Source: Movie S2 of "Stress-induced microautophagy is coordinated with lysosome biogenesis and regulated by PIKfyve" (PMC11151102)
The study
The authors treat cultured human MCF10A cells with ionophores that stress lysosomes, and ask how the lysosomal membrane and the autophagy protein LC3 respond and what controls the response.

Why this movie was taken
It is the live-imaging companion to a still figure of GFP-LC3 in stressed cells. The cells are MCF10A sgATG13, defective for macroautophagy, and express GFP-LC3 (green, the only marker). They were treated with Monensin, a sodium-proton ionophore (methods: 50 µM, about 2 h), then with Apilimod, a PIKfyve inhibitor, added at the end to enlarge lysosomes so they can be seen clearly. Live imaging on an Elyra 7 microscope; whether these frames are SIM-processed is not stated. Left panel: a large area with two individual cells, scale bar 10 µm. Three right panels: additional examples, scale bars 2 µm. No untreated control is shown. Frames are 20 ms apart; the printed clock runs from 0.00 to 1.98 s.

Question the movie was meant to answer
Where is GFP-LC3 located relative to the enlarged lysosomes, and how do the labelled structures behave over about two seconds?

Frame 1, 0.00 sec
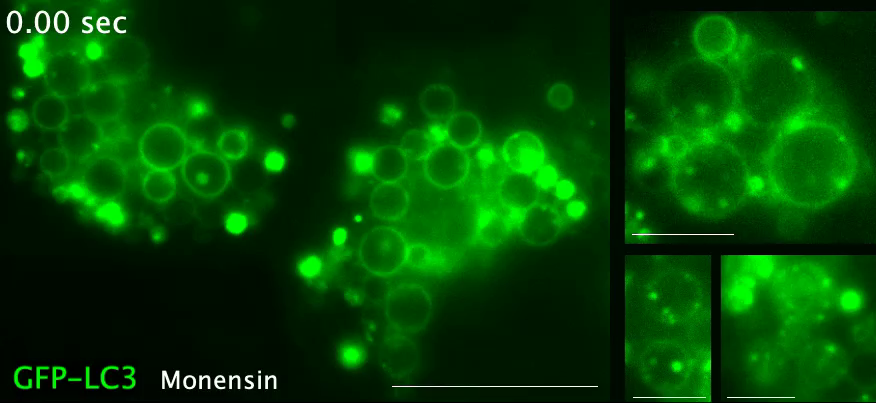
These human epithelial cells carry lysosomes, acidic compartments bounded by a single membrane and kept acidic by the V-ATPase proton pump. LC3 is mostly cytosolic until a conjugation machinery attaches it to lipid. In macroautophagy that happens on double-membraned autophagosomes, but loss of ATG13 cripples the initiating ULK complex here. Monensin swaps protons for sodium, which should neutralise and osmotically stress the lysosomes. In other work, this stress makes the V-ATPase recruit ATG16L1, which conjugates LC3 directly onto the single membrane (CASM) without ATG13 [PMC9082624]. Apilimod blocks PI(3,5)P2 synthesis and swells the compartments, so that membrane and lumen can be told apart.

The cells are already in the responding state: GFP-LC3 outlines many round vacuoles, up to about 2 µm across, consistent with lipidated LC3 on their limiting membranes. Some vacuoles also have LC3 spots within their outline, and others have spots on the rim. The inner spots could be membrane carrying LC3 that has budded into the lumen, as in microautophagy, where neutral pH would spare GFP fluorescence. If so, they should mostly predate apilimod, because the authors' commentary reports that PIKfyve is needed to form such vesicles but not for LC3 lipidation [PMC11864672]. They could equally lie above or below the vacuole; their motion should help decide. The solid bright bodies, many near the cell edges, are probably smaller LC3-rich compartments or aggregates. Without a lysosomal marker or untreated control here, vacuole identity and monensin dependence are inferred.

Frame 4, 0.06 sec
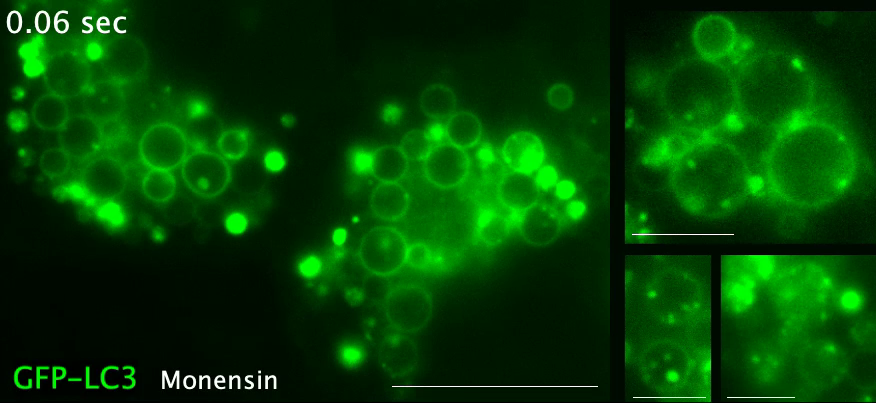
Small LC3-bearing bodies are jostling within the vacuole outlines, while the membranes around them hold still. In the small panel with two stacked vacuoles, the spots in the upper one rearrange from frame to frame, and one appears to leave a cluster and end up near the far rim. If that is the same spot, it covered roughly 0.4 µm in about 20 ms. Motor transport, typically around 1 µm/s, would move it only some 20 nm. Such a step instead fits thermal diffusion of a particle around 100–200 nm in a watery fluid, probably the swollen lumen, since crowded cytoplasm usually slows vesicles much more.

This favours the luminal reading of the mobile spots, though a two-dimensional view does not prove it. Other spots blur and sharpen as they likely change depth. Some near rims barely move, so they may be tethered or on the membrane. The LC3-marked limiting membranes show no visible budding or fusion.

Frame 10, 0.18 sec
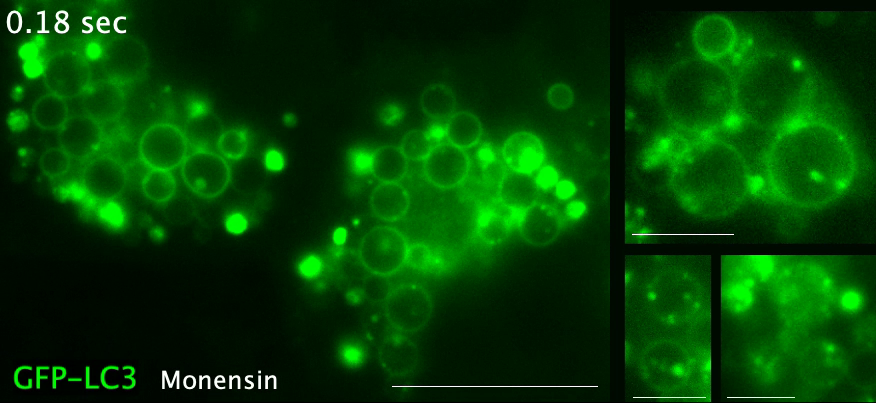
LC3-bearing bodies are moving through depth inside the vacuoles, as a particle crossing the largest vacuole of the upper small panel shows. Its interior looked almost empty, then a faint blur near the centre sharpened within about 40 ms into a bright, slightly elongated body. It is in focus together with the vacuole's crisp rim, so it lies near the widest plane. That places it probably in the lumen, since a cytoplasmic vesicle above or below should look blurred. It shifts sideways by only about 0.1 µm per 20 ms while it sharpens, so most of the change is movement in depth, and it is slower than the fast spot seen earlier. The elongation is too strong for so small a shift to explain by blurring during the exposure, so the body may be irregular or two joined vesicles.

In the neighbouring vacuole, spots that had stayed near the rim for about 0.1 s fade from view, so some apparently tethered bodies are probably only lingering. Two spots on the large vacuole's rim do stay put, within about 0.1 µm. No rim visibly invaginates, so the new body more likely entered focus than formed here.

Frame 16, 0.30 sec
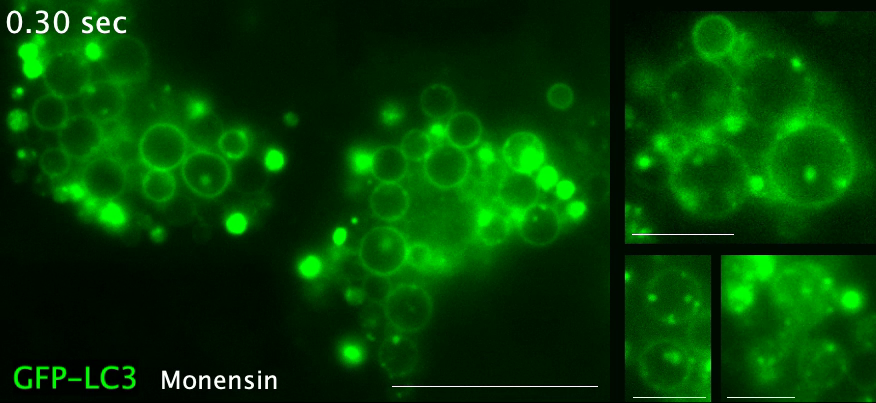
LC3-bearing bodies inside the vacuoles are still wandering without a clear direction, but many more slowly than the earlier fast step. The body in the largest vacuole becomes round and stays in focus, moving only about 0.04–0.12 µm per 20 ms and ending some 0.12 µm from where it began. That implies diffusion of roughly 0.1–0.15 µm²/s, well below what a 100–200 nm particle would show in watery fluid. It may be larger, in a viscous lumen, or loosely held to membrane.

Several spots in the upper stacked vacuole also nearly keep their places, while the bright spot in the lower one shifts and blurs. This suggests a mixture of mobile and confined bodies. Beside the lower-left vacuole of the upper panel, a bright body emerges from a blurred cluster and moves away by about 0.1 µm per frame. A faint round LC3 outline only about 0.7 µm across surrounds it, so it probably moves inside a small dim vacuole of its own rather than in open cytoplasm. The LC3-marked limiting membranes remain stable.

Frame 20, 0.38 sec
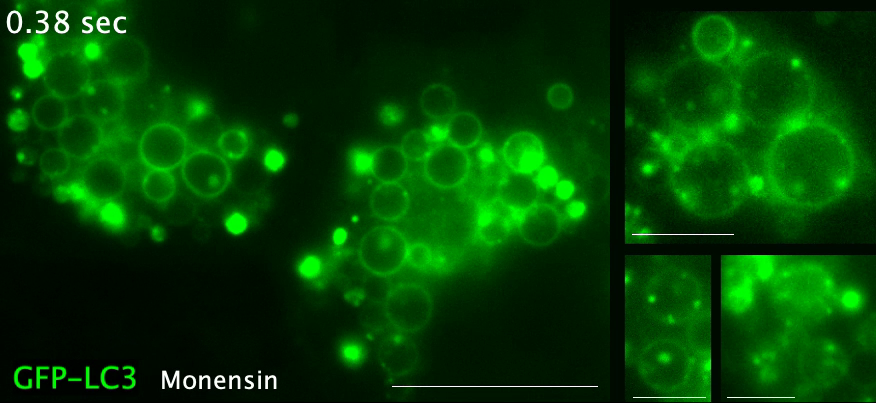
LC3-bearing bodies keep wandering inside the vacuoles, and the one in the largest vacuole now slips out of the focal plane. It stays sharp until about 0.34 s, then fades to a faint blur within 40 ms. The vacuole's rim and a spot on it stay in focus and bright, so neither focus drift nor bleaching explains the loss. As it goes, the body travels about 0.35 µm toward the lower rim in steps near 0.1 µm. That makes the membrane tether I suggested earlier less likely and fits slow diffusion in three dimensions through the lumen.

In the lower-left vacuole, a sharp LC3 spot comes up on the left rim by 0.36–0.38 s out of a diffuse patch that had been drifting along that membrane. It may be moving into focus along the curved membrane rather than forming anew. The bright spot in the lower stacked vacuole dims and then sharpens again, probably one body moving in depth. In the upper one, an inner spot wanders while its neighbours hold position, supporting mobile and confined populations. The LC3-marked limiting membranes show no budding or rupture, so these bodies appear to have formed before filming.

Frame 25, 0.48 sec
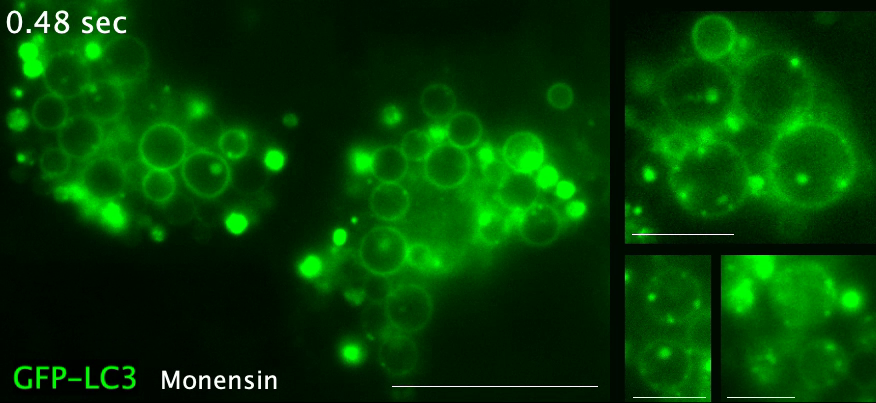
LC3-bearing bodies keep diffusing through depth in the vacuoles, and the one that left focus in the largest vacuole has probably returned. A faint blur near where it vanished sharpens from 0.42 s into a compact round body, shifted only about 0.2 µm. A brief excursion out of plane and back fits a body wandering in the lumen better than one being lost or newly budded.

In the same vacuole, smaller LC3 spots near the rim each appear for about one frame, while the larger body barely moves. In the upper-left vacuole, a bright body likewise lingers as a fainter one approaches, apparently by about 0.2 µm per frame, ending as a streak beside it. Fast and slow bodies sharing a lumen suggest that size or tethering, rather than a uniformly viscous fluid, sets their speed; contact or fusion isn't resolved. In the left cell, an internal body drifts about half a micrometre while its vacuole's LC3-marked membrane stays still.

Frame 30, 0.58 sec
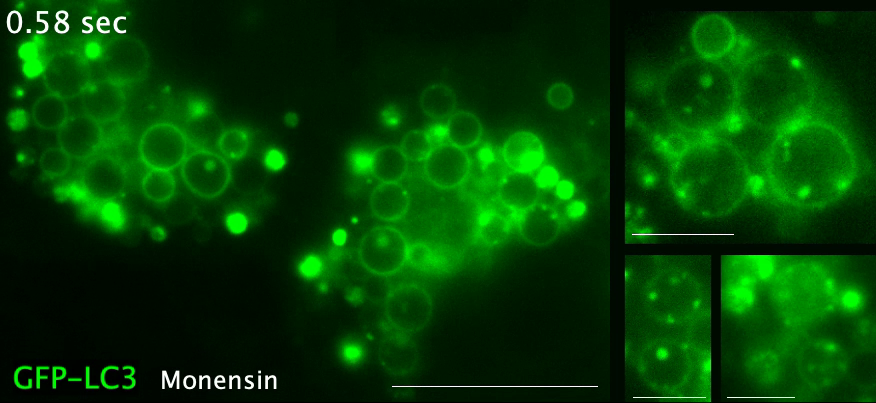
Smaller LC3-bearing bodies outpace larger ones in the same lumen, which supports body size as one control on speed. In the largest vacuole, the large body drifts about 0.26 µm toward the lower rim over 0.1 s. A smaller body appears at 0.50 s and moves roughly 0.1–0.3 µm in most 20 ms intervals, first near the rim and then inward, ending as a streak. The streak could be motion during exposure or two particles. Both bodies share one lumen, so a uniformly viscous fluid alone wouldn't explain the difference.

In the upper-left vacuole, a small body lies beside the larger one at 0.50 s, about 0.3 µm away, and has moved off to about 0.4–0.6 µm by 0.56 s, when a second small body is also in view. The first is probably the one I saw approaching; if so, they met without stably joining, making fusion unlikely.

An LC3 spot just outside the lower stacked vacuole's outline behaves differently: it has been sliding steadily along the rim since about 0.34 s at nearly 2 µm/s. Such persistent, one-way movement fits motor transport of a vesicle along the cytoplasmic face better than diffusion, though nothing here labels a motor or track.

In the lower-left vacuole, an inner body fades while spots on the left and lower rim stay put. The limiting membranes show no visible budding.

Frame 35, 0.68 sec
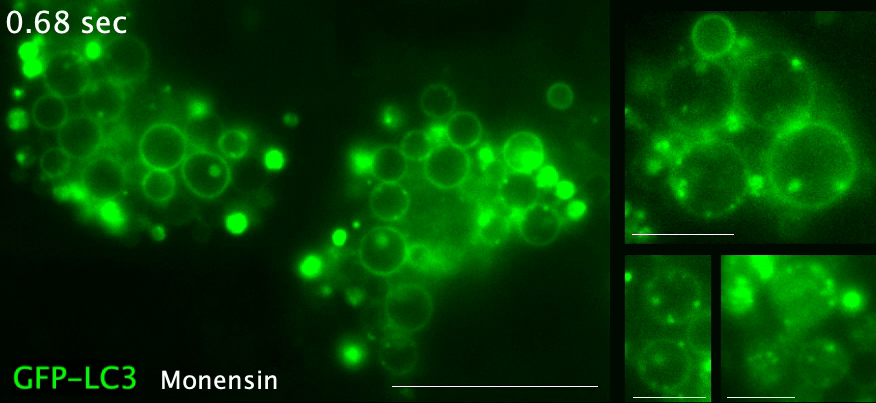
LC3-bearing bodies keep leaving and entering the focal plane inside stationary vacuoles, while others hold position. The bright body in the lower stacked vacuole drifts about 0.2 µm by 0.62 s, then dims and is a faint haze by 0.66 s. In the upper stacked vacuole, three spots remain crisp within about 0.1 µm, so focus drift and bleaching can't explain that loss. Diffusion through depth is the likeliest cause. The LC3 spot sliding along the outside of the lower vacuole's rim slows sharply after about 0.64 s, as a vesicle might on leaving a track or meeting an obstacle.

In the largest vacuole, the large body reverses its earlier drift and moves about 0.2 µm inward and sideways. This fits undirected wandering rather than transport or settling onto the rim. Its smaller companion is lost from view. The large body in the upper-left vacuole blurs as it nears the upper rim.

In the lower-left vacuole, a faint inner body appears briefly around 0.64 s. A second bright spot sharpens beside the left-rim spot between 0.64 and 0.68 s, so this cluster is being built up or brought into focus, and the first spot has not left. Smaller spots stay on the lower rim while shifting slightly along it, which suggests they are membrane-borne and mobile within the membrane. No limiting membrane shows budding or rupture.

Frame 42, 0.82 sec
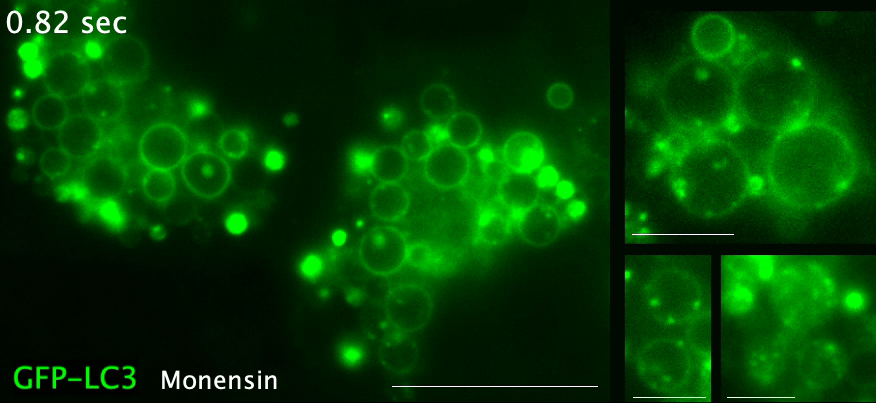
LC3-bearing bodies keep trading places in and out of focus inside stationary vacuoles, and one now looks intrinsically elongated. In the lower-left vacuole, whose lumen was nearly empty, an elongated body appears at 0.80 s. By 0.82 s it has moved about 0.2 µm sideways beneath the upper rim and changed orientation. It may be a tumbling pair of attached vesicles or an irregular membrane fragment, though motion during exposure could also stretch it.

The large body in the largest vacuole stays sharp until 0.74 s, blurs, partly refocuses at 0.78 s, then disappears. Its vacuole's rim and rim spot remain crisp, so it most likely left the focal plane again. In the upper-left vacuole, the large body that had blurred near the upper rim stays traceable there as a haze and is sharp again from about 0.76 s, another brief excursion in depth.

The left-rim cluster of the lower-left vacuole now holds position, supporting a tethered or membrane-borne group. In the left cell, the internal body drifts about 0.4 µm toward its vacuole's centre, away from the membrane. No LC3-marked limiting membrane visibly buds or ruptures.

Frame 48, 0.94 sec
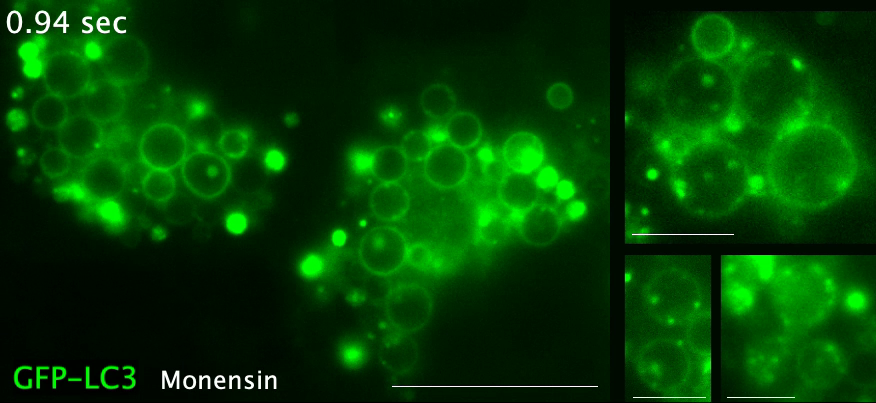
Single LC3-bearing bodies in these lumens appear to tumble as well as wander. In the lower-left vacuole, the elongated body becomes a compact spot at 0.84–0.86 s, elongated again at 0.88–0.90 s, compact at 0.92 s, then blurred. It moves about 0.05–0.2 µm per frame throughout, so motion during exposure is a poor explanation for the stretching. A linked pair or irregular membrane fragment turning end-on and side-on fits better, though two unlinked bodies crossing remain possible. A second, fainter body comes into view near this vacuole's centre at 0.94 s, while the left-rim spots stay put.

In the upper-left vacuole, the body noted earlier persists and a fainter one appears beneath it by 0.92 s. The large body in the largest vacuole has not returned.

In the small dim vacuole beside the lower-left one, the bright body is sharp again by 0.84 s, shifts only about 0.1 µm and then partly returns. It stays within the faint LC3 outline, so it is wandering in a confined space rather than being transported. No limiting membrane visibly buds.

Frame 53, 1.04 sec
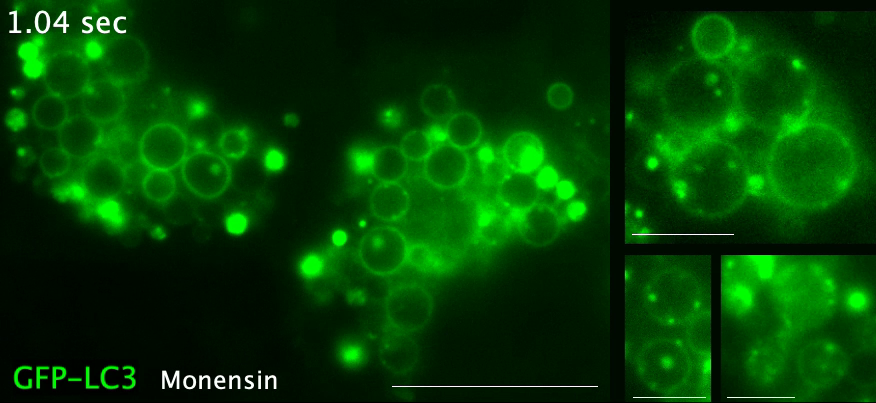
LC3-bearing bodies continue to diffuse in three dimensions, and the lower stacked vacuole now gives a clear luminal example. A diffuse glow inside it becomes a bright, compact body near its centre between 1.02 and 1.04 s. The body is sharp while the vacuole's rim is visible, so it most likely sits in the lumen near the widest plane. It may be the one lost at 0.66 s, but identity can't be followed across the gap. Above it, three spots in the upper vacuole barely move, again showing a confined group.

In the lower-left vacuole, two bodies move separately by about 0.1–0.2 µm per frame. Each looks stretched in some frames and compact in others, which supports tumbling of irregular or paired vesicles, although motion blur may contribute. The left-rim spots remain fixed. The LC3-marked limiting membranes still show no budding, so how these bodies formed remains unseen.

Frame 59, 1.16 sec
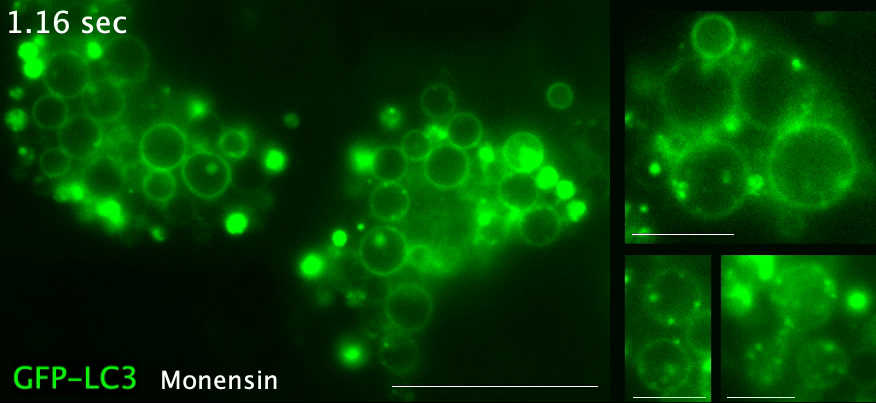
LC3-bearing bodies go on diffusing through depth, and the lower-left vacuole of the upper panel shows one probable excursion out of focus and back. A compact body stays about 0.2 µm inside the upper rim from 1.06 to 1.10 s and fades at 1.12 s. A blur about 0.25 µm further inward then becomes an elongated, perhaps double, body by 1.16 s. Because the body leaves the rim, its pause there was probably not a stable tether; a linked pair turning side-on would explain the new shape.

In the upper-left vacuole, a small body shifts about 0.35 µm in 40 ms while its larger, dimmer companion moves less and both then blur. That again suggests size limits speed, and that the two aren't joined. The bright body in the lower stacked vacuole stays near its centre until 1.10 s, then fades to a haze, while three spots above persist.

In the small dim vacuole beside the lower-left one, the bright body only jitters within about 0.2 µm. It never crosses the faint LC3 outline, as expected for a body enclosed in a lumen. The LC3-marked limiting membranes remain smooth and intact.

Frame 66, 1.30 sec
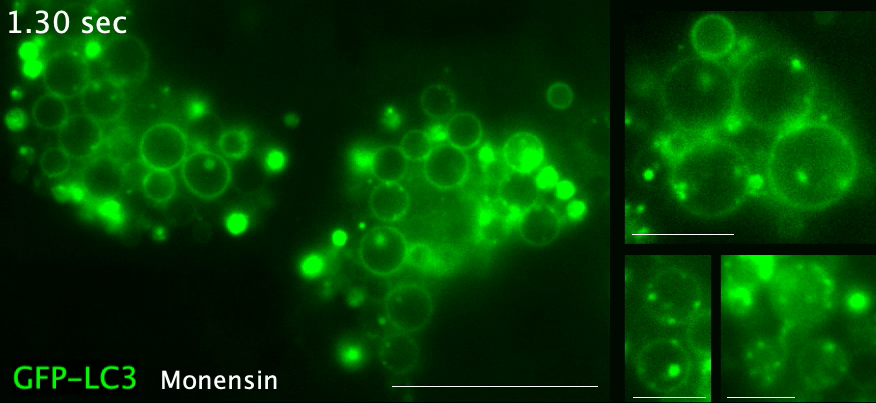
LC3-bearing bodies are drifting back into focus in two vacuoles while the membranes around them stay put, as expected for cargo diffusing in a lumen. In the largest vacuole, nearly empty since about 0.8 s, a faint blur at 1.20 s becomes a bright compact body by 1.28 s and an elongated one by 1.30 s. From 1.24 s it moves sideways only about 0.1 µm, so most of the change is probably motion through depth. It is likely the same large body, and its earlier elongation on entering focus suggests an irregular or paired vesicle. The lower stacked vacuole's haze likewise sharpens into a bright body, supporting depth movement rather than dispersal.

In the lower-left vacuole, the elongated body turns compact and then blurs away, while the left-rim spots remain.

In the upper-left vacuole, a larger and a smaller body keep about 0.3 µm apart from 1.24 to 1.28 s as they drift inward. That makes my conclusion that such neighbours aren't joined less secure: these could be loosely linked, or briefly adjacent by chance. No limiting membrane visibly buds.

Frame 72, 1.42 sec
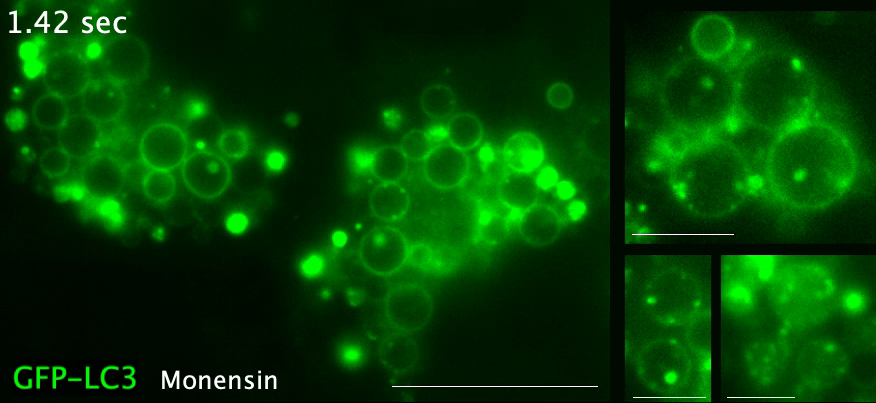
LC3-bearing bodies keep diffusing within stationary vacuoles, and the one in the largest vacuole now gives the clearest evidence of tumbling. It stays in focus throughout, moving at most about 0.15 µm per 20 ms and ending close to where it began. Meanwhile its outline changes from nearly upright at 1.32 s to lying across the lumen at 1.36–1.38 s, then tilted. Blurring during the exposure would need a shift of about 0.2–0.3 µm, more than it makes, so it is probably an irregular or paired vesicle rotating freely.

In the upper-left vacuole, the smaller body lies nearly 0.5 µm from the larger one at 1.34 s and is lost after 1.36 s while the larger stays visible, weakening the loosely linked pair I considered.

In the lower-left vacuole, a body just inside the right rim shifts about 0.3 µm along it, while left-rim spots remain fixed. In the small dim vacuole beside it, the bright body drifts about 0.2 µm toward one side and blurs at 1.42 s, presumably leaving focus within that lumen. The LC3-marked limiting membranes show no budding.

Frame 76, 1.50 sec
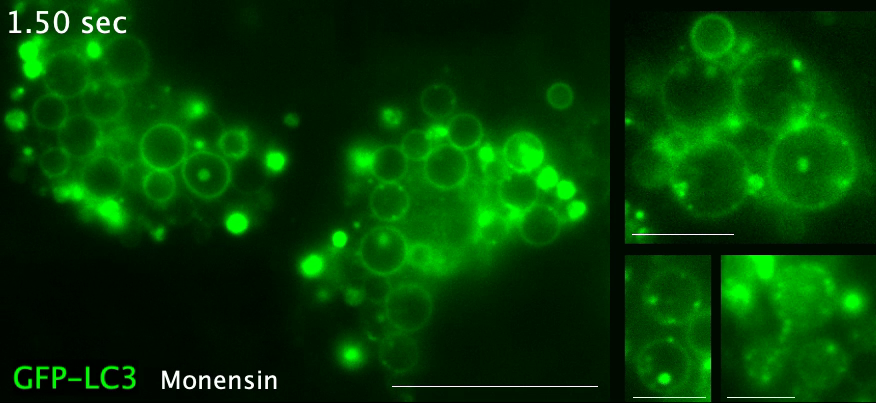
LC3-bearing bodies keep tumbling and diffusing while the vacuole membranes stay put. In the largest vacuole the body stays in focus and passes from tilted to nearly round, tilted again, then upright at 1.50 s. It shifts no more than about 0.1 µm per 20 ms until a final step of about 0.2 µm, so the earlier turns fit rotation better than motion blur; the last upright shape lies along that larger step and may be partly blur. In the left cell, a vacuole's inner body moves about 0.6 µm to near its centre, mostly in two steps between 1.42 and 1.46 s. It is one large body in continuous view, and such uneven steps are normal in diffusion.

The larger body in the upper-left vacuole dims as it drifts about 0.25 µm toward the upper rim, probably leaving focus, and a smaller one flashes into focus near the same rim at 1.46 s. The one inside the right rim of the lower-left vacuole is lost by 1.48 s, so it was probably not tethered there, unlike the persistent left-rim spots.

In the small dim vacuole beside it, the bright body has spread into a haze that fills the faint outline, as expected if it moved out of focus within that lumen. No LC3-marked limiting membrane buds.

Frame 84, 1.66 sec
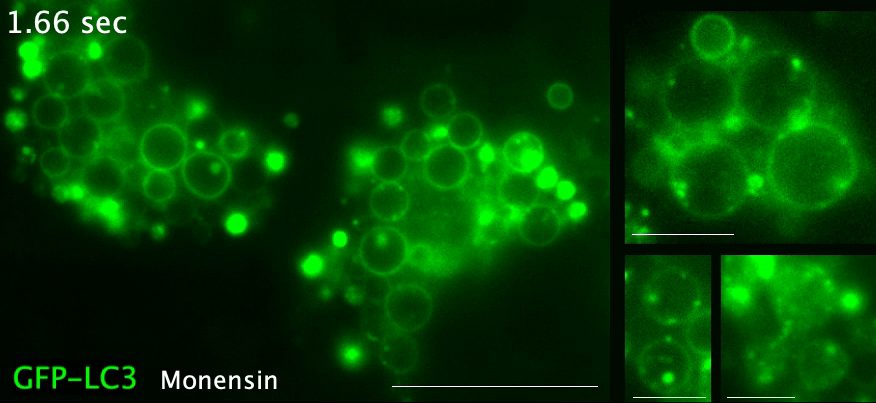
LC3-bearing bodies keep diffusing through their vacuoles, and the one in the largest vacuole leaves focus again. It remains near the centre at 1.52 s, is gone by 1.56 s and doesn't return, while the surrounding rim stays crisp, so loss through depth remains likelier than bleaching or focus drift.

In the left cell, the central body drifts about 0.6 µm toward one side of its vacuole, blurring as it goes. The small steps add up in nearly one direction, but chance diffusion can do this over 0.16 s. Its return toward the membrane, after earlier moving away, argues against sustained transport.

The upper stacked vacuole keeps its three spots, and the lower-left vacuole keeps its left-rim cluster, again indicating confinement. In the lower-right panel, a row of spots along a vacuole border also persists with only local rearrangement; these are probably membrane-associated or wedged between compartments. No limiting membrane visibly buds or ruptures.

